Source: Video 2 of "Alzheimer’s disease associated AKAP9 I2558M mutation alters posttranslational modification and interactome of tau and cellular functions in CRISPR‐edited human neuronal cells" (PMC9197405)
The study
The authors use CRISPR-Cas9 to put a rare Alzheimer's-associated variant, AKAP9 I2558M, into human SH-SY5Y neuroblastoma cells that stably express P301L mutant tau, differentiate them into neuron-like cells, and compare them with AKAP9 wild-type cells for tau and cell functions.

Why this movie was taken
It is one of four conditions (wild type or I2558M, each with vehicle or NAC) in an oxidative stress assay. Here AKAP9 wild-type cells had 50 µM N-acetyl cysteine (NAC, a reactive oxygen species inhibitor) for 1 h, then 5 µM CellROX Orange for 30 min and washes. Single panel: grey transmitted-light image; yellow is presumably the CellROX Orange signal, reporting oxidative stress. IncuCyte live imaging at 37°C, one image every 15 min; printed clock 0 h 0 min to 1 h 15 min. Scale bar 200 µm; field 0.88 x 0.65 mm.

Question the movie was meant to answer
How strong is the oxidative stress signal in NAC-treated wild-type cells, and does it change over time?

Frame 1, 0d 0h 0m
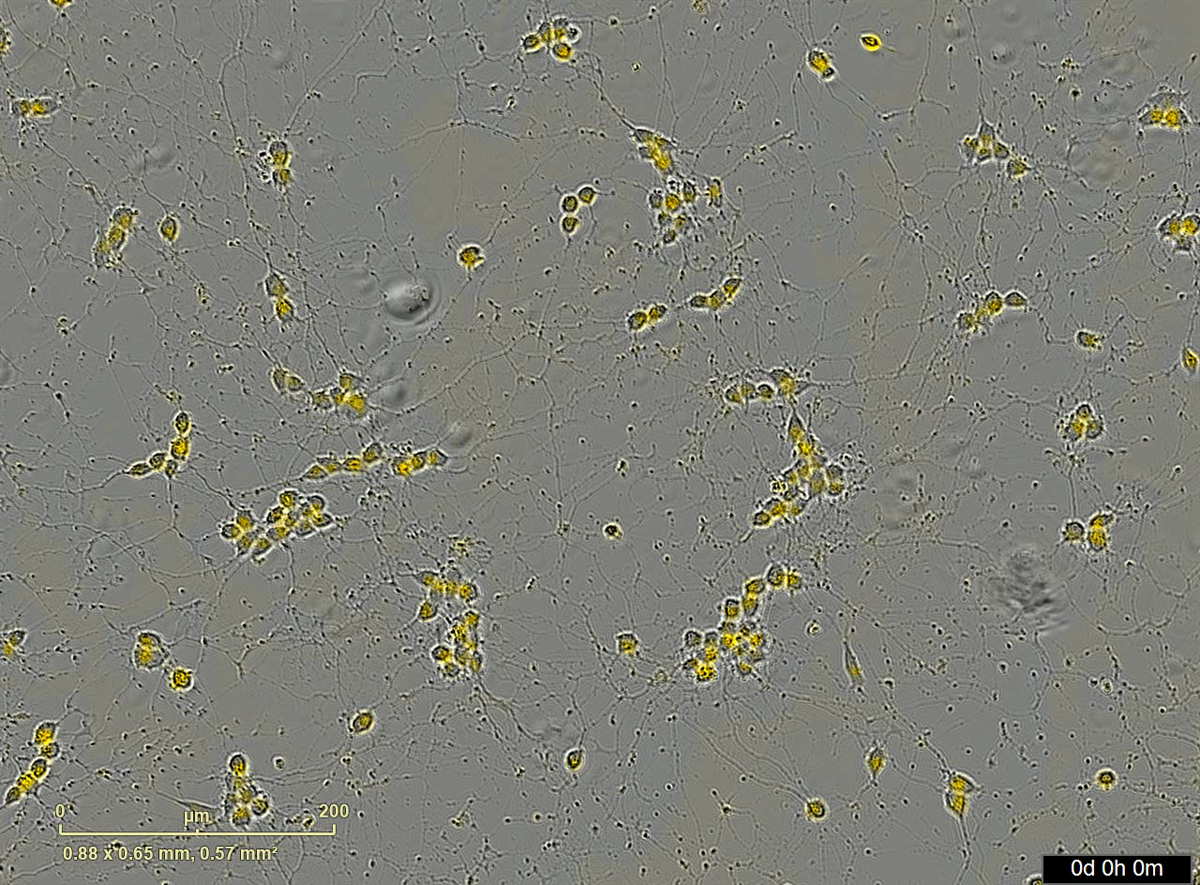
These neuron-like SH-SY5Y cells carry P301L mutant tau, a microtubule-binding protein made prone to aggregation, together with normal AKAP9, a scaffold known from other work to anchor PKA and other signalling enzymes at the Golgi and centrosome. Their metabolism, mitochondria especially, continually makes reactive oxygen species, which glutathione and antioxidant enzymes normally hold in check. NAC should strengthen that defence by supplying cysteine for glutathione, and CellROX, presumably the fluorescent signal here, lights up once oxidised inside the cell. The movie asks how much oxidation remains after NAC and whether it changes.

At the start, the cells look differentiated: their bodies sit singly or in small clumps and chains, and long, fine neurites link them into a sparse network. Nearly every cell body already carries CellROX signal, so NAC has not abolished dye oxidation. The signal is patchy within cell bodies and differs between neighbours, probably reflecting uneven dye-rich cytoplasm and real differences in redox state. Neurites show little, perhaps because they hold so little cytoplasm. Many bear beads, which could be normal varicosities or early degeneration, and a few isolated round cells may be stressed or dying. Without the vehicle condition, this frame cannot show how much NAC lowered the signal.

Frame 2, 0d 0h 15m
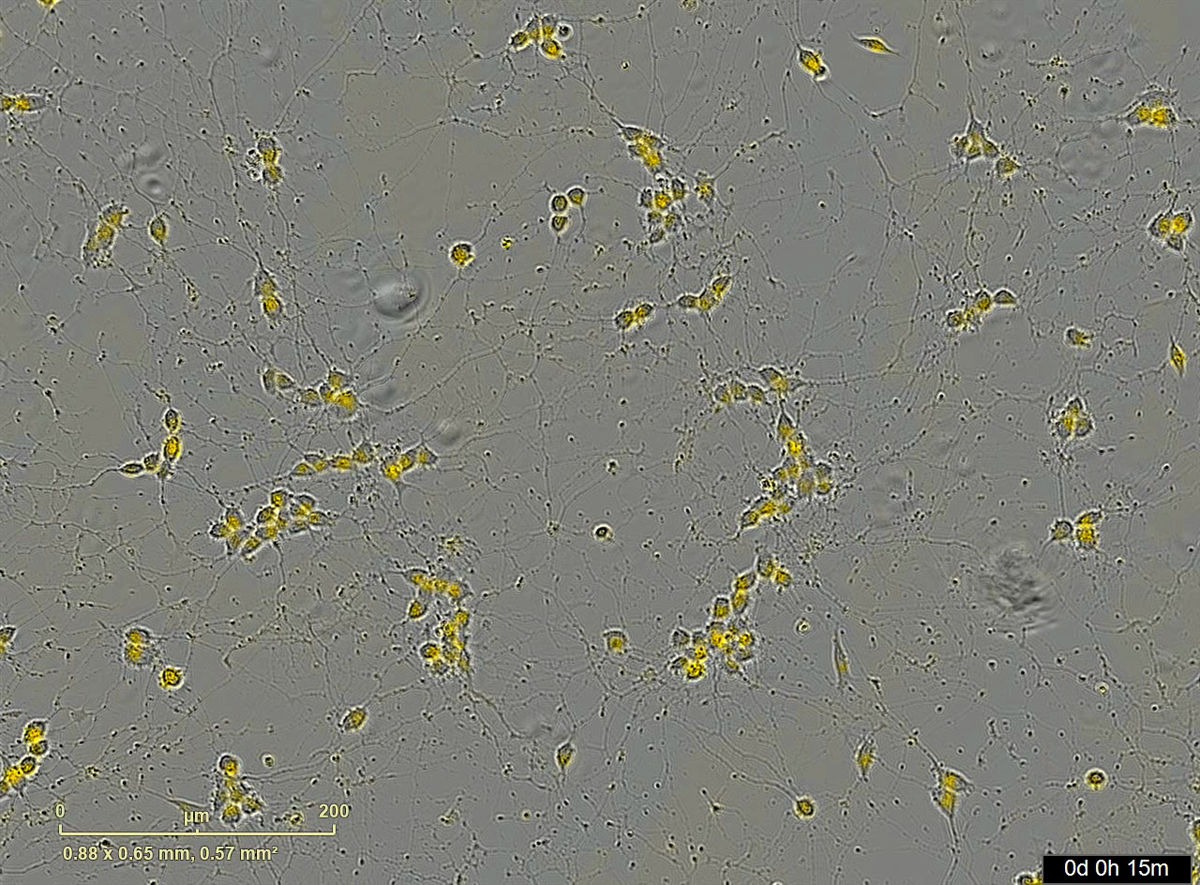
The cells as a population keep the same CellROX signal over these 15 minutes, within about 5%, so there is no sign of a burst of oxidation. Bright and dim neighbours mostly keep their rank, which favours lasting differences in dye content or redox state over brief fluctuations. Some clumps look slightly softer, as after a small focus change, but they do not lose signal. Because oxidised CellROX is thought not to be readily reduced back, a steady signal suggests little net new oxidation, or new oxidation balanced by dye loss or bleaching; it does not show that ROS production has stopped.

Several cell bodies meanwhile relax from rounded to flatter, more angular or spindle shapes. The isolated cell near the top edge changes most: it lengthens into a spindle and loses about a third of its signal in the same step, so here dimming goes with spreading. A cell in one central-left chain now shows a short tapered process. They are probably re-spreading through actin and adhesion remodelling after the washes and return to 37°C. The neurite network stays in place, with no widespread retraction or new fragmentation.

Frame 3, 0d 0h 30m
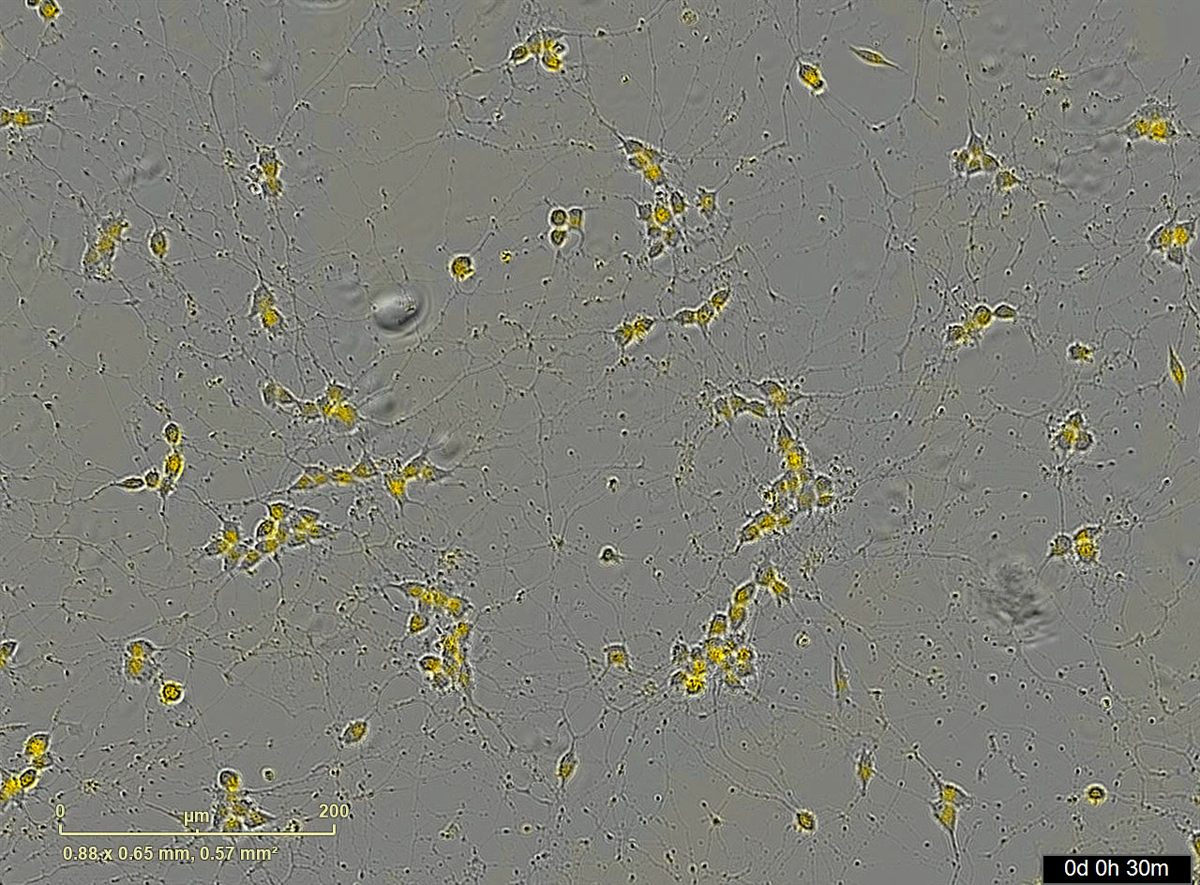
The cells go on flattening and re-spreading while their CellROX signal begins to slip, by about 6% across the population, so there is still no sign of a new oxidative burst. The right-hand member of the small round trio in the upper centre becomes angular and swings down flush against its neighbours, the nearby pair sharpens into points, and cells in the central-left chain splay out with clearer tapered processes. This continued change fits the earlier guess of recovery from the washes, with actin and adhesions probably pulling the cell edges outward.

The brightest clumps and round cells remain bright, but some isolated cells dim more clearly. The spindle near the top edge is down to about half its starting signal, and the single cell just left of the lower-centre clump also loses signal. The lone cell with short processes farther down stretches out yet keeps its brightness, so reshaping does not always bring dimming. Thinning of the cytoplasm, dye loss, bleaching or focus could explain the losses, so they are not evidence that NAC is lowering ROS.

The neurites keep their connections and beads without widespread fragmentation, which argues against rapid, general degeneration.

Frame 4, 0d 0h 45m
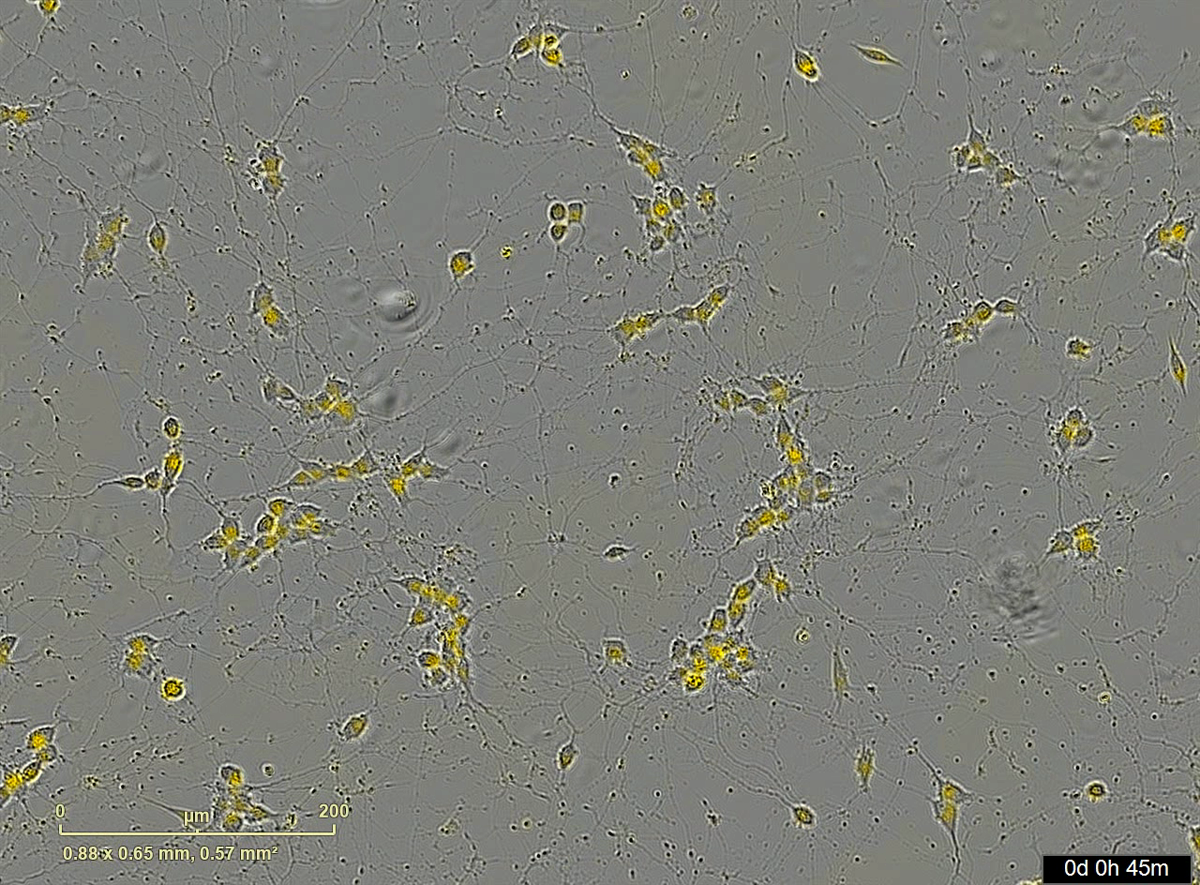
Some of the remaining round cells now polarise, so re-spreading continues, while CellROX signal holds or falls slightly. The small, weakly labelled round cell in the central gap becomes a spindle with a point at each end. The bright single cell above it, left of centre, goes from round to teardrop, tapering toward a neurite below. Actin at the edge and new adhesions could reshape a cell this way within 15 minutes. It weakens the earlier suggestion that isolated round cells were dying, at least for these two. Nearby, the central pair stretches toward the neighbouring chain.

The densest clumps stay bright. The teardrop cell's total signal falls by about a sixth while its brightest parts hold, as a change of outline could produce. The round cell at lower right loses about as much and also dims at its brightest points. It stays round, so flattening cannot explain its loss; dye leakage, bleaching or focus could. No widespread brightening appears, so there is still no oxidative burst, and the neurite network persists.

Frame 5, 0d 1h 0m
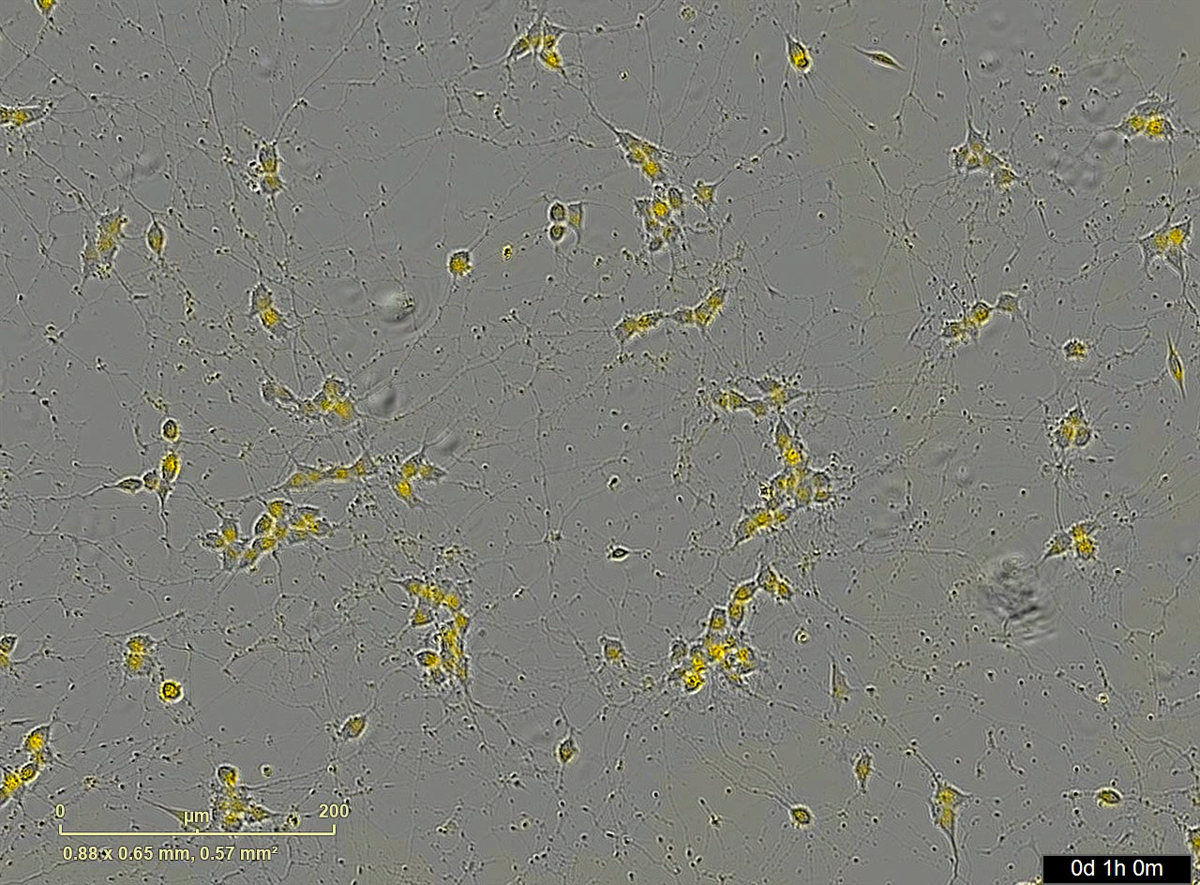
The cells keep remodelling their edges, and some now shift their bodies, without an oxidative burst. The round cell at lower right, which had stayed round until now, elongates into an asymmetric oval and moves about 10 µm, so it too is still responsive. The lone lower-centre cell keeps edging along its own neurite, about 5 µm in this step, as in slow translocation of a cell body. The right-hand member of the upper-centre trio draws out a tapered tail, and the end cell of the chain at upper right fans into a star with pointed processes, probably through actin protrusion and new adhesions.

The change is not all one way. The teardrop cell left of centre loses its taper and becomes compact again, and the small spindle in the central gap rounds up but keeps a process on one side. Their polarisation at 45 minutes therefore looks like reversible probing rather than steady re-spreading.

CellROX signal stays strong in the dense clumps and the bright round cell at lower left, but the population as a whole loses another 7% or so. The single and spreading cells lose most: the trio cell and the star-shaped cell drop by about a fifth to a quarter, and the top-edge spindle is now faint. Dye loss, bleaching or thinning could do this, so the fading does not show falling ROS. The neurite network persists.

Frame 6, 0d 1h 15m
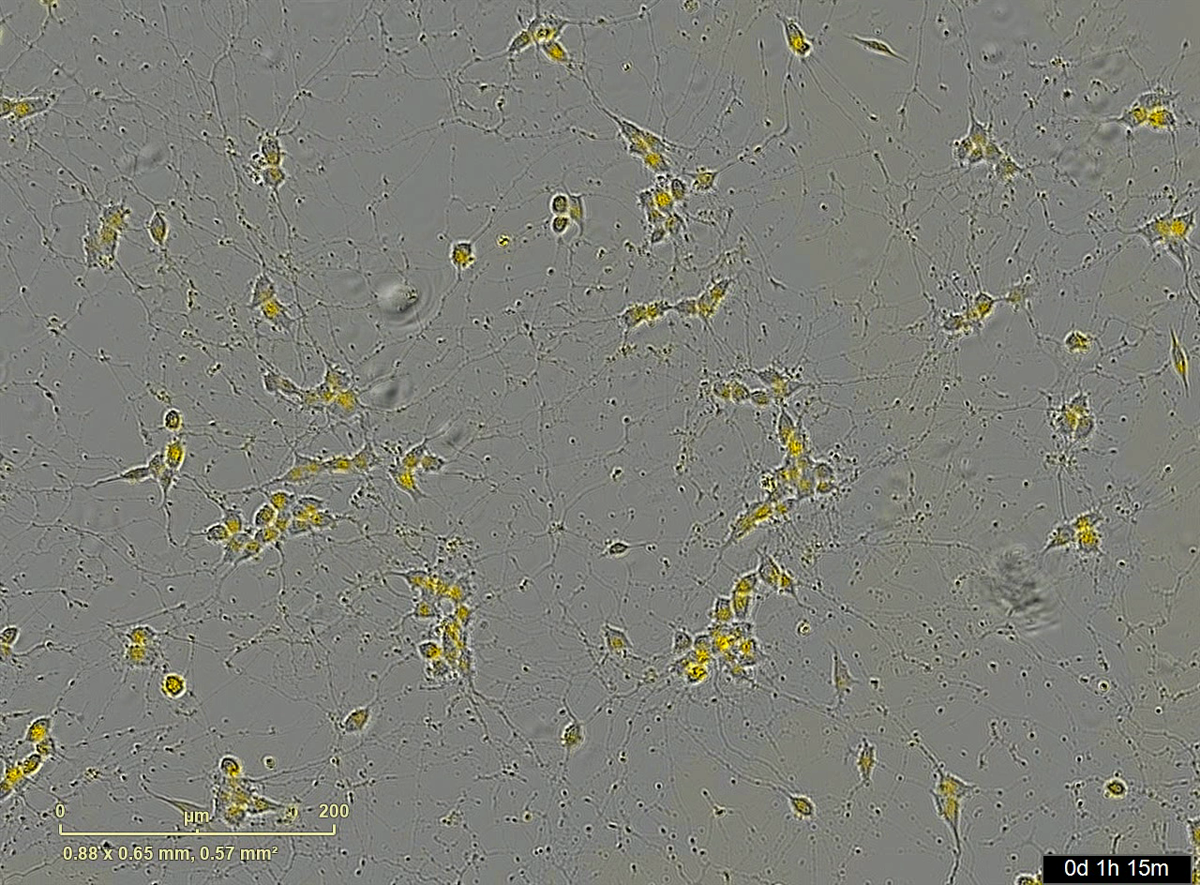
The cells end this stretch still reshaping, and CellROX signal now slips in the dense clumps as well as in single cells, with no widespread brightening. The round cell at lower right, which had become oval, is compact and round again, while the small cell in the central gap flattens back into a spindle. These reversals support local, reversible contraction and protrusion, probably driven by actomyosin and adhesion turnover. The lone lower-centre cell moves farther along its neurite, about 20 µm since the start, so cell bodies relocate as well as change outline. Elsewhere cells keep spreading: the pair at the top of the lower-centre chain splays out with a sharper tapered process, and the star-shaped end cell of the upper-right chain looks flatter and draws away from its neighbour, joined by a thin strand.

Across 75 minutes the population loses about a fifth of its displayed signal, nearly all of it after 15 min. Most cells share the loss: large clumps fall about 5 to 15%, and some singles much more. The neurite network persists. The cells therefore retain substantial oxidised dye after NAC without a visible new burst. Much of this signal could have formed during loading, so neither its level nor its slow loss need mirror current ROS production.

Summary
These differentiated cells constantly generate ROS, largely from mitochondria, while glutathione and antioxidant enzymes remove them. NAC should support this defence by supplying cysteine, and CellROX presumably records the oxidation that still occurs. At 0 min nearly all cell bodies already carry patchy signal, with bright and dim neighbours. The signal is level to 15 min, then falls slowly, to about four fifths of its starting value by 1 h 15 min. Large clumps lose about 5 to 15% and some single cells far more, most clearly the cell near the top edge, down by a third at 15 min and by half at 30 min. No widespread brightening appears.

The cells meanwhile remodel. The top-edge cell changes from round to spindle by 15 min, and many clumps splay and extend pointed processes by 45 min to 1 h. Some changes reverse: the round cell at lower right becomes oval at 1 h and compact again at 1 h 15 min. Some cell bodies also move, such as the lone lower-centre cell, which travels about 20 µm along its neurite. Recovery from washing, through actin and adhesion turnover, probably explains much of the re-spreading. The beaded neurite network persists, without widespread fragmentation.

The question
The movie answers this partly. NAC-treated wild-type cells show readily visible but uneven CellROX signal in most cell bodies at 0 min, and it declines slowly rather than rising; comparing 0 min with 1 h 15 min shows this best. The file's last image, at 1 h 30 min, continues the fall, to about three quarters. No oxidative burst is seen at the sampled times.

The decline is not special to NAC or to wild-type cells. The paper's other three movies lose about 23 to 31% by 1 h 15 min, including the wild-type vehicle cells, so shared dye leakage or bleaching is a likelier cause than a NAC effect. Nor do the displayed frames show NAC lowering the signal: labelled cell bodies in the wild-type vehicle field look no brighter than here, and if anything dimmer. That is one field each with unknown display scaling, so it cannot settle NAC's effect. In A549 cells, 1 mM NAC for 1 h, twenty times this dose, lowered CellROX Orange only from 1.00 to 0.71 (PMC8945565). Oxidised dye may also have accumulated during loading, so the movie cannot measure current ROS production.

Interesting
1. The top-edge cell spreads and loses signal, whereas the lower-left round cell stays compact and loses only about a tenth. Spreading may thin labelled cytoplasm below what the display shows, or rounding may accompany stress. But the lower-right cell dims by 45 min while still round, so spreading is not the whole cause. The contrast is clear in these cells, but its generality is uncertain. Measure integrated raw signal and cell volume, using an inert cytoplasmic dye and a death marker.

2. Some cells reverse shape within 15 min, including the lower-right cell. This suggests reversible contractility rather than simple re-spreading. I am fairly confident of the reversal, less so of the mechanism. Image each minute with an actin reporter, with and without a myosin II or ROCK inhibitor, and include unwashed cells.

3. The beaded neurites remain connected for 75 min. Beads could be stable varicosities, cargo accumulations or slow, tau-related damage. Persistence is clear at network level; identity is unknown. Follow them for longer with synaptic, mitochondrial, tubulin and tau markers, comparing cells without P301L tau.

